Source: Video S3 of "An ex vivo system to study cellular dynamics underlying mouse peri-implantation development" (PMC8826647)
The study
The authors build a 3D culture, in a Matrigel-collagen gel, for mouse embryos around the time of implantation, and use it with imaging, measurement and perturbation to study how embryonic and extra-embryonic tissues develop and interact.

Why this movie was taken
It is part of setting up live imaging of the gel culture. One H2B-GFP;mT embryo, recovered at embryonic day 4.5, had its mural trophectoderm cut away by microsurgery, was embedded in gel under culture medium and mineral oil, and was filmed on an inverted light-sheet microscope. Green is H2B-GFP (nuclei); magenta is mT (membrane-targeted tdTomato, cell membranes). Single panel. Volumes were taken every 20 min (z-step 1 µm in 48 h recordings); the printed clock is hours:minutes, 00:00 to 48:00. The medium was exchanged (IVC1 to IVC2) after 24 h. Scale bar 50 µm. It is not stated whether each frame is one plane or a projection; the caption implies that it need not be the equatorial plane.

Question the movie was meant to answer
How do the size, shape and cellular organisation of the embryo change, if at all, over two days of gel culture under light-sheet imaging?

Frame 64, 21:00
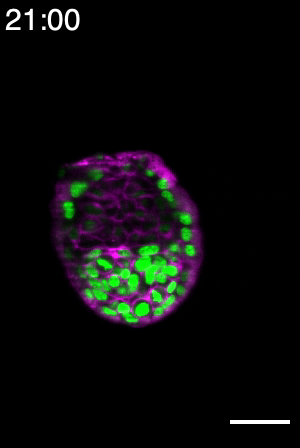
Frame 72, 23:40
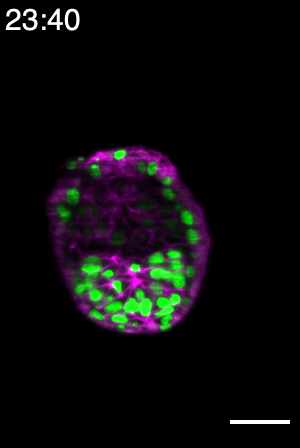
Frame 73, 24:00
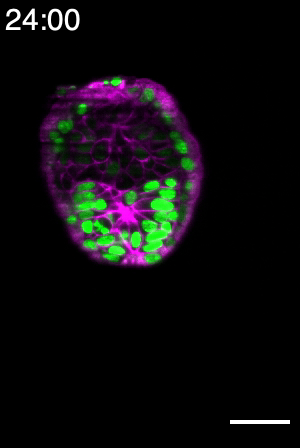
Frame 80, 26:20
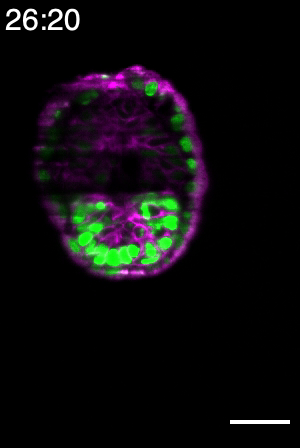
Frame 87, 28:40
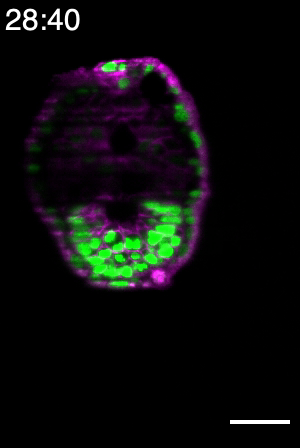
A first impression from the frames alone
The apical focus sits progressively closer to the tissue boundary, and the first lumen opens at the mouth of the cup, not inside a closed rosette. Seen: a star-shaped mT focus lies inside the epiblast at 24:00, lies close to the extra-embryonic boundary by 25:20-26:00, and loosens. The first persistent dark space (26:40-27:20) is a notch open toward that boundary. Known: the usual account is apical constriction followed by hollowing at the rosette centre, with later joining to the extra-embryonic cavity. Inference: the rosette may unfold on one side, so that the lumen's roof is extra-embryonic tissue or its matrix. The lumen would then be an interface lumen from the start. A shifting plane could mimic the movement.

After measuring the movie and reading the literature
Mouse embryo's first cavity opens at tissue boundary
In the one cultured mouse embryo filmed here, the first dark cavity appears on the border between the future body and its support tissue, as the source paper already reports, while the apparent approach of the cells' meeting point to that border is uneven and unproven in three dimensions.

Two decisive tests could not be run. The film gives one plane, so the three-dimensional distance from rosette focus to tissue border is unknown, and there is no stain to say what roofs the first cavity. Everything seen here is from one embryo.

At implantation, mouse epiblast cells point their apical ends at a shared focus, a rosette. In a standard account the cavity forms by hollowing at its centre. The first reader proposed that the focus instead approaches the extra-embryonic ectoderm (ExE) and that the cavity starts as a notch on that border.

The opening site is the firmer part. A persistent dark space is present in the epiblast mouth in all ten frames from 26:40 to 29:40, and no void appears at the centre in any of 18 frames. The space beside it at the interface is mostly dark too, but reads lighter at 28:40 and a thin band is visible in some frames. A light-sheet shadow lies on the left of the border from 25:00. The missing roof is therefore unresolved.

The approach of the focus is weaker. Its distance from the border is 18-26 um at 24:00-24:40 and 5-15 um at 25:00-26:20, but only three of five steps to 25:40 go down, the next two go up, and the error is about 6 um. Distance from the distal tip rises from 43.5 to 61.3 um by 25:40 without epiblast growth, then falls to 50.0 by 26:20. More than one focus coexists earlier. The one independent film that can be tested, Video S6, shows no shift: its focus stays put and opens in place (0 of 1). A changed slice explains the trend about as well as real movement; correlation shows no plane jump from 24:20 to 27:20, but slow drift is possible.

The source paper already makes the main claim. It counts 38 of 42 gel embryos opening at the epiblast-ExE boundary, adds in utero embryos, and explains it by heterogeneous nucleation. Figure 7J shows the same sequence at the same hours, and Figure S5F-G shows rosettes elsewhere with the lumen expanding from the border. A 2026 study with the same culture reports rosettes and lumina nearer the ExE.

What is left is a two-dimensional trace in one embryo and a hint that a gap in the ExE, visible at 26:00-26:20, precedes the notch. One-sided unfolding is untested. Segmenting focus, border and gaps in the full volumes from 23:00 to 28:00 would settle these points. The solid part is the authors' own conclusion, so I score it low.

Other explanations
1. A different slice through a branched or multiple-focus rosette mimics the approach (about 0.5). For: the caption points to Fig 5B for the equatorial plane at each time point, implying this film need not show it; foci are multiple; reversals of 5-7 um; S6 shows no shift. Against: image correlation is steady from 24:20 to 27:20. Not testable without volumes.
2. The illumination shadow sets the apparent boundary (contributes; about 0.1 as sole cause). For: left-side step from 25:00. Against: the tip distance changes without using the boundary.
3. A closed rosette lumen whose roof is too dim to see (about 0.1). For: S6 opens as a ringed space at its focus; interface reading of 0.14 at 28:40 and a thin band in some frames. Against: interface and mouth are dark together at 26:40-27:20. A roof made of ExE would still be a boundary lumen.
4. Medium exchange at 24:00 triggers the change (about 0.1). Timing only; the rosette was already present at 23:20-23:40. No unexchanged control is available.

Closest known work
Nearest: PMC8826647 (source, passages and figures opened): same site, culture and time course (Fig 7J). New remainder: only a 2D focus-distance trace in one embryo, and a possible ExE-first order.
PMC13046470 (passages read; uses the 3D-geec culture): rosettes and lumina sit nearer the ExE boundary than in ExE-devoid embryos, as its boundary-anchoring model predicts. Same idea; compares embryos and a model in the passages read, not one focus over time.
PMC3991392 (passages read): rosette, then central lumen by hollowing of apical membranes; the contrasting account.
PMC6686005 (passages read): ExE folding at implantation; no lumen site in those passages.
Christodoulou 2018 (multiple rosettes) was not found in the open collection and not read.

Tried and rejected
Automatic focus picks before 23:20 and after 26:20 locked onto other bright patches and are not used. The first void segmentation missed the plainly visible notch, failing its positive control; the row-normalised disc measure replaced it and finds the notch from 26:40. Matching Fig 7J to this embryo by eye was inconclusive (similar timing and a similar mitotic figure, but a top cell clump not seen here). The claim of a steady approach is rejected: 3 of 5 steps decrease. S4 looks like a projection; S1 and S2 are too early.

